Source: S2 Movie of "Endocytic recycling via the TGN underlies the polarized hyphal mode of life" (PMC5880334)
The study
The authors tag the chitin synthase ChsB, a cell-wall enzyme that is an integral membrane protein, in the filamentous fungus Aspergillus nidulans, and use fluorescence microscopy and mutants to follow its traffic in hyphal tip cells.

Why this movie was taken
It is part of the work on how ChsB travels between internal compartments and the hyphal tip. A living hypha co-expresses mCherry-ChsB and GFP-RabE (the fungal RAB11, a marker of secretory vesicles). No mutation or drug treatment is mentioned for this movie. Left panel: ChsB, inverted grey (dark = more signal). Middle: RAB11, inverted grey. Right: merge, ChsB magenta, RAB11 green, overlap white. The tip is at the top. The paper calls the vesicle store next to the apical membrane the Spitzenkörper. Both channels were recorded simultaneously with a beam splitter. Frames are single middle planes, 1 per second for 4 min, played 15 times faster. The printed clock appears to be in seconds (0 to 239.710), although the caption says min:sec. No scale bar is given.

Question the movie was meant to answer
Where are ChsB and RAB11 in the hypha relative to each other, and does this change over time?

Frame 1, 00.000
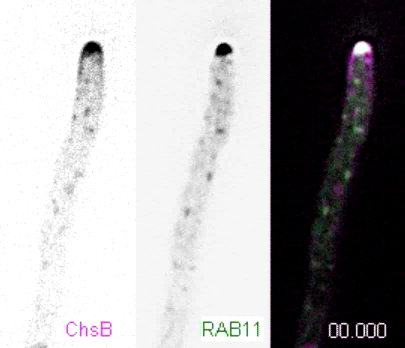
The tip cell of this hypha extends by delivering membrane and wall-building enzymes to one small apical area. ChsB, which helps build wall chitin, spans the membrane and so must travel in carriers. From other work in *Aspergillus*, RAB11 is recruited as late Golgi cisternae mature into secretory vesicles. Motors carry these along microtubules and actin to the Spitzenkörper, where they gather before fusing with the apical membrane. Endocytosis just behind the apex can retrieve membrane proteins for recycling. Imaging both proteins simultaneously tests where ChsB shares the RAB11 compartment and where the two part.

At the start, the hypha is strongly polarized: both proteins concentrate and overlap at the apex, consistent with a well-stocked Spitzenkörper. The signal there is too saturated to separate stored vesicles from ChsB already in the membrane. RAB11 ends abruptly at the base of this apical store, whereas ChsB continues along the flanks, probably as delivered enzyme in the plasma membrane. Farther back, scattered puncta, probably Golgi or endosomal compartments and carriers, contain mainly RAB11, mainly ChsB or both, so the overlap is only partial there. A single frame cannot show whether the tip is growing or which way the puncta move.

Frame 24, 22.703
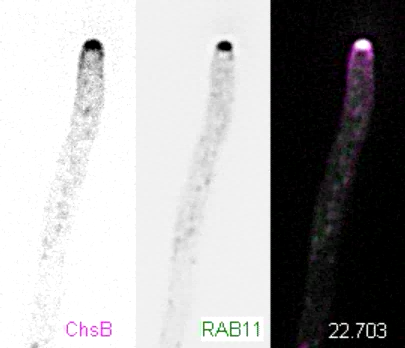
Deep in the hypha, compartments held still at first set off toward the tip. A RAB11-rich compartment well behind the bend stays put until about 12.7 s, then elongates, splits and by 20.7 s lies about 1.3 hyphal widths closer to the apex. From 16.7 s it coincides with a ChsB spot that it either carries or has reached. A second RAB11 compartment farther back, with weak ChsB, advances nearly one width over much the same time. Motor-driven delivery would fit. By contrast, a ChsB-rich, RAB11-poor body nearer the tip stays in place, probably a Golgi or endosomal compartment.

The apical store rearranges within seconds, bulging backward at about 12 s and along one flank at 15 s, then rounding up. Its apparent shrinkage and the paling of RAB11 at 22.7 s are a one-frame display change, not vesicle loss. ChsB still extends down the flanks beyond RAB11, supporting a membrane pool. The apex advances by about a twelfth of the hyphal width.

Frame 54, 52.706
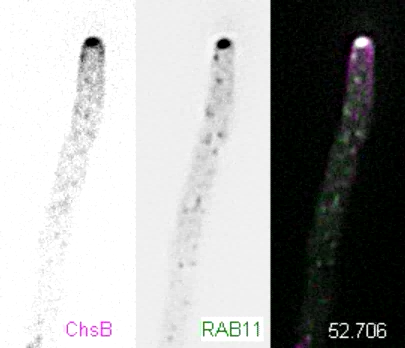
The tip cell shows distinct RAB11 compartments behind the apex that stay put for 10 s or longer, several also carrying ChsB. Two flank the stationary ChsB-rich body nearer the tip, one on one side from about 32 to 46 s and another on the other side until about 55 s, without merging with it. Another, between this body and the apex, sharpens from about 42 s and overlaps ChsB by 52.7 s. Such persistence is too slow for steady motor-driven transport and would suit late Golgi cisternae or recycling endosomes, though a small focus shift could sharpen them.

At the apex, a compact body carrying both proteins lies behind one shoulder of the store at 25.7 to 26.7 s and shrinks by 27.7 s; it may be a carrier cluster joining the store or detached from it. The store then tilts to one side around 33 to 43 s before becoming a compact oval. Another shared body lies behind the same shoulder at 52.7 s. ChsB still extends along the flanks. The apex has advanced by nearly a fifth of the hyphal width since the start.

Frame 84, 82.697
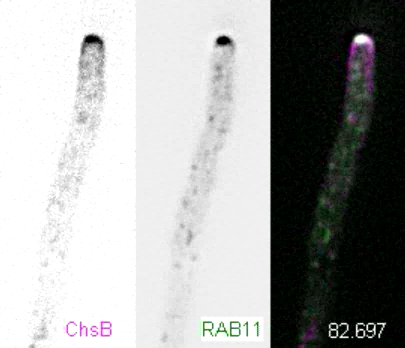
Well behind the bend, one compartment that already holds ChsB gains RAB11, as expected if a late Golgi cisterna matures into secretory carriers. ChsB marks the site from about 58 s while RAB11 is weak. RAB11 there then rises about sixfold over its surroundings by 77.7 to 79.7 s, while ChsB less than doubles and the compartment stays almost in place. Both weaken from 81.7 s, when RAB11 turns ragged. Nearby cytoplasmic RAB11 rises only slightly over this time, so display change does not explain the build-up; arrival of other RAB11 material or a focus shift remains possible, and release of carriers is not resolved.

The ChsB-rich body nearer the tip stays in place. A separate RAB11 punctum lies just behind it at about 78 to 81.7 s and against it at 82.7 s, so this contact looks like approach by another compartment rather than recruitment.

At the tip, the RAB11 store goes from oval to crescent, tilts, then flattens against the apex, while ChsB still lines the flanks beyond it. The apex advances by roughly a tenth of the hyphal width.

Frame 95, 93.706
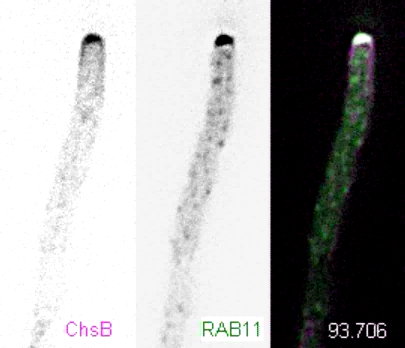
A RAB11 compartment comes to rest against the ChsB-rich body, so the two touch rather than fully share one compartment. The RAB11 punctum lies a quarter of a hyphal width behind the ChsB from 83.7 to 86.7 s, then sits beside it, slightly nearer the flank, from 87.7 to 92.7 s. ChsB remains at the site when RAB11 weakens at 93.7 s. Transfer between neighbouring organelles or a passing carrier that pauses would fit better than a cisterna maturing and breaking up.

Farther back, the compartment that had gained RAB11 loses most of it by 84.7 s, and its ChsB falls to background. This suits a matured late Golgi cisterna dispersing as carriers, but none is seen leaving, and it may have drifted out of focus.

RAB11 puncta crowd the cytoplasm behind the apex from 87.7 s, most with little ChsB. Because RAB11 intensifies along the whole hypha within one second, this is mainly display rescaling, not a burst of vesicle production.

The apical store keeps reshaping, extending briefly down one flank at 91.7 s before becoming a compact cap. ChsB still outlines the flanks beyond it, and the apex keeps advancing slowly.

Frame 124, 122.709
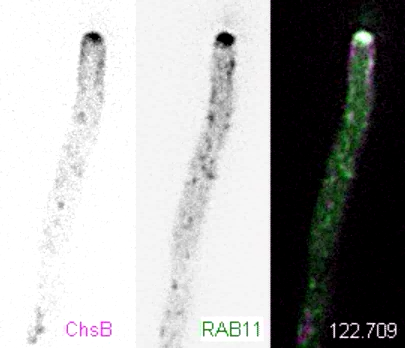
A RAB11 carrier with weak ChsB runs away from the tip, the first clear rearward transport of both proteins. From about 105.7 s it travels down the subapex, covering about 1.8 hyphal widths by 110.7 s and passing the stationary ChsB-rich body. In other work, ChsB moves in both directions at about 1.6 to 1.7 µm/s (PMC4425547), and endocytosed ChsB is thought to return to the Golgi by a dynein-dependent route (PMC11245547); retrieval is therefore a plausible guess here. The RAB11 compartment then turns back slowly toward the tip, lies just behind the ChsB-rich body at 111.7 s and overlaps it by 117.7 to 122.7 s. RAB11 therefore reaches this site by moving in, not by gradual recruitment. Farther back, another ChsB spot persists from about 107.7 s with little RAB11.

The apical store extends down one flank at about 101.7 s. A compact body carrying both proteins pinches off there by 103.7 s and rejoins at 106.7 s, so material detached briefly and probably returned. At 112.7 s the store bulges backward. By 122.7 s RAB11 lines the opposite flank. The apex advances slightly.

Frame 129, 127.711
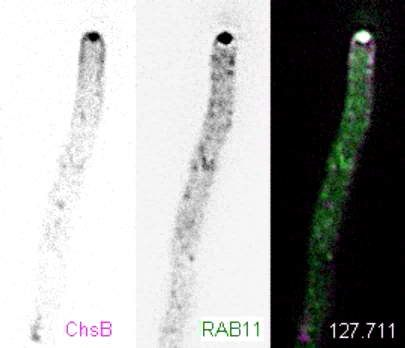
The ChsB-rich body at the bend outlasts its contact with RAB11. Its RAB11 spot becomes less distinct after 122.7 s and is intermittent afterwards, while its ChsB stays in place at much the same strength to 127.7 s. A cisterna maturing into carriers should lose its ChsB cargo too, so this body is more probably a longer-lived endosomal or Golgi compartment visited by a RAB11 carrier. The ChsB spot farther back also stays in place with little RAB11, so it is a separate compartment. RAB11 clusters between these two sites with little ChsB.

Behind the apical store, RAB11 puncta appear along one flank, then on both flanks at 125.7 to 126.7 s, and break into several by 127.7 s. They change too much between frames to reveal direction; they are probably carriers near the cortex, although RAB11-positive recycling compartments are also possible.

The apical store, and the strongest ChsB within it, becomes more compact, while ChsB still lines the flanks. No further tip advance is clear over these 5 s.

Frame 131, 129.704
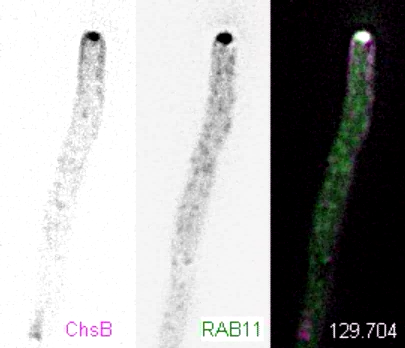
RAB11 carriers behind the apex redistribute within about 2 s, while the larger ChsB pools hold their places. The angular RAB11 cluster at the bend loosens by 128.7 s and is nearly diffuse by 129.7 s, and the flank puncta behind the apical store lose definition at the same time. Dispersal of small, mobile carriers, or their leaving the thin focal plane, would fit. Gross defocus is less likely because ChsB still sharply outlines the flanks, but lower RAB11 contrast may contribute.

Not all RAB11 compartments are so brief: one punctum well behind the bend stays almost in place, with little ChsB. Conversely, a small ChsB spot just tipward of the bend and a larger ChsB body at the rear of the view persist with little RAB11, probably Golgi or endosomal compartments. The ChsB spot behind the bend weakens without clearly gaining RAB11, so maturation remains unproven.

The apical store flattens slightly but stays full, with no clear tip advance.

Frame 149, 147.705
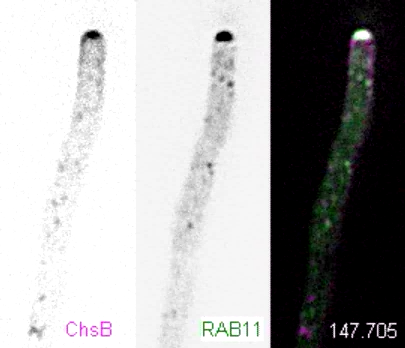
RAB11 again visits the long-lived ChsB-rich body, then leaves it unchanged. A RAB11 punctum lies against this body by 141.7 s, coincides with it brightly at 143.7 s and has largely gone by 144.7 s, while the ChsB stays in place. A brief meeting with a carrier would explain this better than maturation, though its arrival route is not continuous.

Farther back, RAB11 gathers on compartments that last long enough to suggest organelles. From 135.7 s puncta emerge at the bend, and one stays nearly in place through 147.7 s with little ChsB. A second RAB11 spot behind it holds its position from 138.7 s, on or beside ChsB; a late Golgi cisterna or recycling endosome would fit. Neighbouring ChsB spots remain poor in RAB11, as does the rear ChsB body, which becomes irregular with a smaller spot on its tipward side.

Nearer the tip, an elongated flank cluster carrying both proteins at 144.7 s gives way to separate puncta by 147.7 s, direction unresolved. RAB11 in the apical store flattens into a dome, with ChsB extending past its edges, and the apex advances slightly.

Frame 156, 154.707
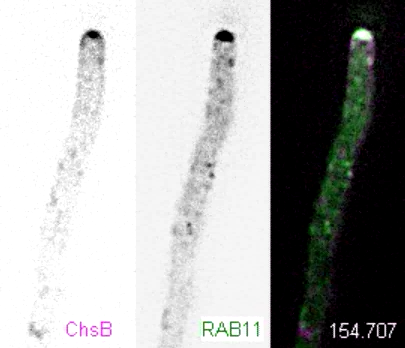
The hypha moves ChsB both ways within a few seconds. The ChsB-rich body that had stayed in one place leaves it after 148.7 s, is seen midway at 149.7 s, and by about 152 s lies some 1.5 hyphal widths farther from the tip, beside RAB11 compartments at the bend. It carries little RAB11. Its speed, over half a hyphal width per second, suits motor-driven transport, perhaps of an endosome, though one-second sampling could link different bodies.

Near the apex, RAB11 puncta hold their place on one flank until about 150.7 s. A cluster carrying ChsB then lies successively tipward, most of a hyphal width closer by 153.7 s, where it stops outside the apical store with strong ChsB at 154.7 s. This suits delivery along a cytoskeletal track. The store briefly bulges backward at 152.7 s and then flattens.

The stationary RAB11 compartment at the bend persists while a neighbour strengthens and overlaps ChsB. From about 152.7 s RAB11 also appears beside the rear ChsB body, largely offset from it. Other ChsB spots stay RAB11-poor. Any tip advance is very small.

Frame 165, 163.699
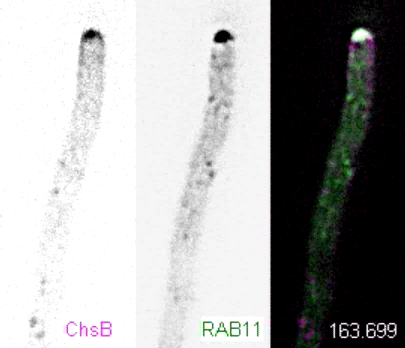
At the rear, a RAB11 compartment leaves the neighbourhood of the ChsB body and runs toward the tip. It stays beside the ChsB until 159.7 s, then advances about one hyphal width by 163.7 s, appearing stretched along its path. The ChsB body resolves into two spots that remain behind, so RAB11 was a transient neighbour rather than being recruited to it. Motor-driven transport of a carrier without detectable ChsB would fit.

The apical store may take in RAB11 material from just behind it. The flank carrier cluster fades by 155.7 s, leaving some ChsB there, RAB11 forms a broken band beneath the store at 157.7 s, and the store extends down that same flank at 159.7 s before rounding up by 163.7 s. Focal shifts could mimic this, and no single carrier is followed in. ChsB remains on the flanks where RAB11 is now sparse, supporting a separate membrane pool.

At the bend, two RAB11 compartments persist for the full 9 s, the rearward one intermittently overlapping weak ChsB; such anchored bodies suit late Golgi or recycling endosomes. Tip advance is not clear.

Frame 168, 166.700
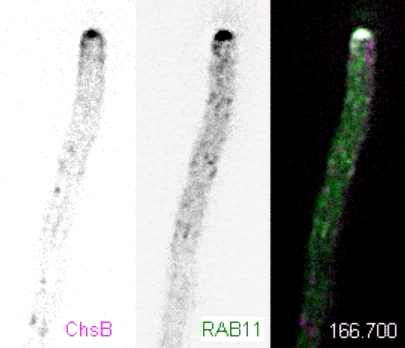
The Spitzenkörper's edge is reworked again, with RAB11 material exchanging along one flank in about a second. The apical store extends down that flank at 164.7 s, retracts to a flat cap at 165.7 s, and by 166.7 s a cluster of RAB11 puncta lies just behind it on the same side. The cluster overlaps flank ChsB that RAB11 had left exposed at 163.7 and 165.7 s. Carriers docking with and leaving the store would fit, but so would focal shifts, and no single carrier can be followed. It therefore adds no proof of the carrier uptake suggested earlier.

At the bend, the tipward RAB11 compartment stays put though fainter, while its rearward neighbour becomes irregular, perhaps tubulating or splitting. Behind the bend, the ChsB spot persists with little RAB11, as do the two rear spots.

RAB11 seems to rise throughout the cytoplasm, but the haze outside the tip rises too, so display scaling probably contributes. No tip advance is clear.

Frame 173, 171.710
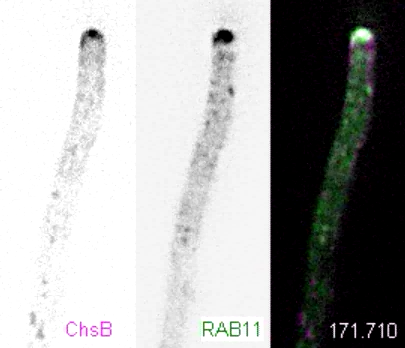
The hypha's subapical RAB11 compartments turn over within seconds while its ChsB pools hold. At the bend, the long-lived RAB11 bodies rearrange, dwindle to one distinct spot by 169.7 s and are hard to make out by 171.7 s. They could have broken up into carriers or left the focal plane; no carriers are seen leaving. Farther back, a RAB11 cluster persists and overlaps weak ChsB by the end, possibly a late Golgi cisterna. The ChsB spot behind the bend stays in place without gaining RAB11, and the two rear spots remain.

Along one flank, a RAB11 punctum emerges at about 168.7 s, strengthens, then shifts slightly tipward by 171.7 s. Its slow pace suits a compartment held near the cortex better than steady motor transport, and it carries no distinct ChsB.

On the opposite flank, RAB11 projects from the apical store at 168.7 s, lies just behind it at 169.7 s, then the store rounds up. ChsB strengthens on that shoulder and remains as RAB11 recedes, consistent with delivery to the membrane, though fusion is not resolved. No tip advance is clear.

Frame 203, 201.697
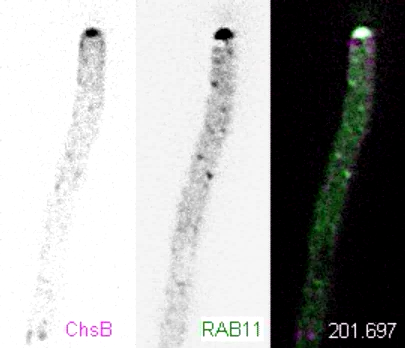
A RAB11 compartment with weak ChsB on one flank creeps toward the tip. It is visible at 175.7 s, moves almost one hyphal width closer to the apex by about 186.7 s, then slows. Weak ChsB coincides with it at several points, including 181.7, 193.7 and 201.7 s. At this pace steady motor transport is unlikely; a tethered organelle or short, interrupted runs would fit. Its track is nearly continuous from second to second, which makes a chance chain of different compartments less likely.

Farther back, the RAB11 cluster condenses into one strong spot by 181.7 to 186.7 s, becomes ragged at 191.7 s and is gone by 196.7 s. A late Golgi cisterna breaking into carriers would fit, as would focal loss. Two bend compartments, faint at 191.7 s, recur in the same places and finally overlap weak ChsB, so the earlier bend losses may have been focal.

The ChsB spot behind the bend persists, RAB11-poor. The two rear ChsB bodies now lie side by side, also RAB11-poor.

The apical store extends down one flank at 186.7 s, then flattens into a dome, leaving flank ChsB exposed. The apex advances barely, by about a twenty-fifth of the hyphal width.

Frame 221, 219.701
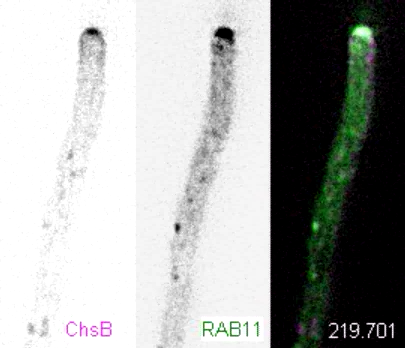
A compartment behind the bend holds its place while RAB11 builds up on it, as expected of a late Golgi cisterna. Weak RAB11 lies with a faint ChsB spot at 204.7 s, is distinct from 207.7 to 213.7 s, becomes ragged at 216.7 s and is strong at 219.7 s. The dip, and display rescaling that brightens RAB11 everywhere in the last frame, make steady recruitment uncertain.

At the bend, the rearward RAB11 compartment condenses at 207.7 s, then becomes irregular and weak. Two ChsB spots are clear near those sites at 219.7 s with little RAB11; either RAB11 left before ChsB or other cisternae came into focus. The two rear ChsB bodies stay RAB11-poor.

The creeping flank punctum is seen intermittently until about 206.7 s and is then lost, well short of the apex. From about that time other RAB11 puncta, some with weak ChsB, linger just behind the apical store, probably waiting carriers, and lie against it by 219.7 s; uptake is not resolved. ChsB forms a thinner cap against the apex and still lines the flanks. No tip advance is clear.

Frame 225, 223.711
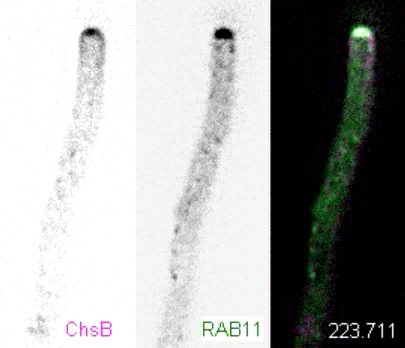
A late Golgi-like compartment behind the bend loses its RAB11 within about 2 s, right after its strongest signal. The RAB11 spot shrinks at 220.7 s, when a thin RAB11 line runs rearward along the same flank toward a second punctum, and is almost gone by 221.7 s. Small puncta then lie along that flank. Breakup into tubules or carriers would fit, but the faint ChsB there fades too, so focal loss remains possible, and ChsB is not seen leaving in carriers. The rear punctum stays put throughout with little ChsB, probably a separate, anchored compartment.

Just behind the apex, RAB11 puncta flank the store at 220.7 to 221.7 s and abut its rear corners at 222.7 s. By 223.7 s the store is a flatter cap with puncta mainly on one flank. This again suggests uptake, though no fusion is resolved. ChsB still lines the flanks.

The bend ChsB spot remains RAB11-poor, as do the two rear bodies, which merge into one irregular patch. No tip advance is clear.

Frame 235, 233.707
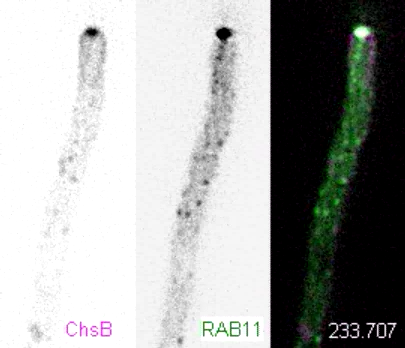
A carrier cluster waits beside the Spitzenkörper, touches it and then vanishes without clear uptake. RAB11 puncta sit just behind one shoulder of the store from 223.7 s and condense by 225.7 s into a body that also carries ChsB. It connects with the store's rear edge at 228.7 s, is separate again at 229.7 s, lies slightly farther back and smaller at 230.7 s, and is gone in both proteins at 231.7 s. Fusion with the flank membrane, departure, uptake within one second or focal loss all remain possible. ChsB still lines the flanks.

Farther back, the RAB11-poor ChsB spot behind the bend jumps tipward by more than half a hyphal width between about 228.7 and 230.7 s and joins two others at the bend, probably a short motor-driven run. One of these, stationary, coincides with RAB11 on and off from 226.7 s and clearly at 231.7 and 233.7 s, as expected of a late Golgi cisterna recruiting RAB11, although display brightening exaggerates the final rise. Its tipward neighbour overlaps RAB11 only briefly. The long-lived anchored RAB11 punctum fades by 228.7 s.

The two rear ChsB bodies separate again by 226.7 s, so they had not truly merged. No tip advance is clear.

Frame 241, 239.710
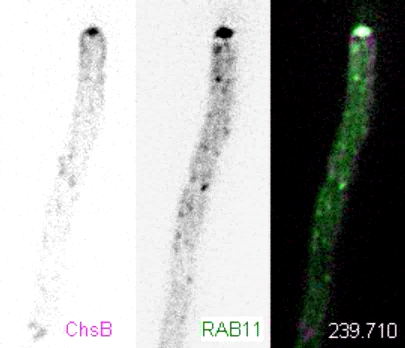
A stationary compartment at the bend keeps its RAB11 to the end, the longest overlap with ChsB at this site since recruitment began. Its RAB11 shifts only slightly rearward and is strongest at 239.7 s, while the ChsB beside it stays weak and becomes a little offset. A late Golgi cisterna shedding ChsB-bearing carriers would fit, but two touching compartments cannot be excluded. Just behind the bend, three RAB11 puncta with little ChsB persist until 236.7 s, then lose definition within a second, probably by dispersal or focal loss.

On one flank near the apex, a RAB11 punctum emerges at 235.7 s and strengthens in place, carrying at most weak ChsB, so it looks tethered rather than in transit. The apical store briefly trails a RAB11 tail at 234.7 s and ends as a wide, flat cap.

Over the four minutes the partition holds: the two proteins share the apical store throughout and internal compartments only intermittently, while flank ChsB and the rear bodies stay mostly RAB11-poor.

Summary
The tip cell keeps a full RAB11 vesicle store (Spitzenkörper) against its apical membrane from 0 to 239.7 s and concentrates ChsB in the same place. The store reshapes within seconds, bulging or extending down a flank (12–15, 91.7, 101.7, 159.7 s), then compacting; arrival and fusion are not resolved. A carrier cluster touched it at 228.7 s but separated again before vanishing. ChsB also lines the flanks where RAB11 is sparse, probably as enzyme in the plasma membrane. Farther back, one stationary ChsB compartment gained RAB11 about sixfold and then lost both proteins (58–84.7 s), as expected of a late Golgi cisterna maturing into carriers, though none was seen leaving and focal loss is possible. Other overlaps arose when a RAB11 compartment moved beside a lasting ChsB body (87.7–92.7, 111.7–122.7, 141.7–143.7 s). Carriers ran tipward (12.7–20.7, 150.7–153.7, 159.7–163.7 s) and rearward (105.7–110.7, 148.7–152 s).

The apex advances about 0.3 hyphal width by 93.7 s and just over half by the end, with the store keeping pace.

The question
ChsB and RAB11 overlap strongly at the apex in every frame, but only partly elsewhere. Flank ChsB and the rear ChsB bodies are mostly RAB11-poor, while many subapical RAB11 puncta carry little visible ChsB (0, 93.7, 154.7, 239.7 s). This partition persists, while overlap at individual compartments comes and goes, sometimes by apparent recruitment and more often by movement. At the apex, the strongest ChsB becomes a smaller core inside a RAB11 cap of much the same size; ChsB dims in the subapex and cytoplasm too, so bleaching probably contributes. RAB11 display changes abruptly at 22.7 and 87.7 s, so its brightness is not comparable across those times. The movie answers location clearly and change over time partly: saturation hides vesicles versus membrane, and a single plane cannot establish ChsB's whole route.

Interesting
1. The hypha slows gradually, from about a quarter of a hyphal width per minute at first to under a tenth after 154.7 s, while apical ChsB contracts and RAB11 stays abundant. Supply could be falling, or light could be damaging the cell or bleaching mCherry. The slowing is fairly sure, its link to ChsB unsure. Vary light dose and measure growth with unsaturated, bleach-corrected intensities.

2. A ChsB-rich, RAB11-poor body stays near one place for almost 150 s, meets RAB11 compartments three times without losing its ChsB, then probably runs 1.5 hyphal widths rearward. It could be an endosome holding retrieved enzyme, or an earlier Golgi compartment; the rear ChsB bodies may be similar or vacuolar. Its persistence is sure, its identity unknown. Co-image Golgi, endosomal and vacuolar markers, and block endocytosis.

3. Most RAB11 compartments stay put for many seconds or creep tipward (175.7–201.7 s), yet a few run quickly in either direction. Tethering, interrupted runs, or a mixture of cisternae, recycling endosomes and carriers could explain this. The contrast is fairly sure, identities less so. Use faster volumetric imaging with a late Golgi marker, and impair kinesin, dynein or microtubules.

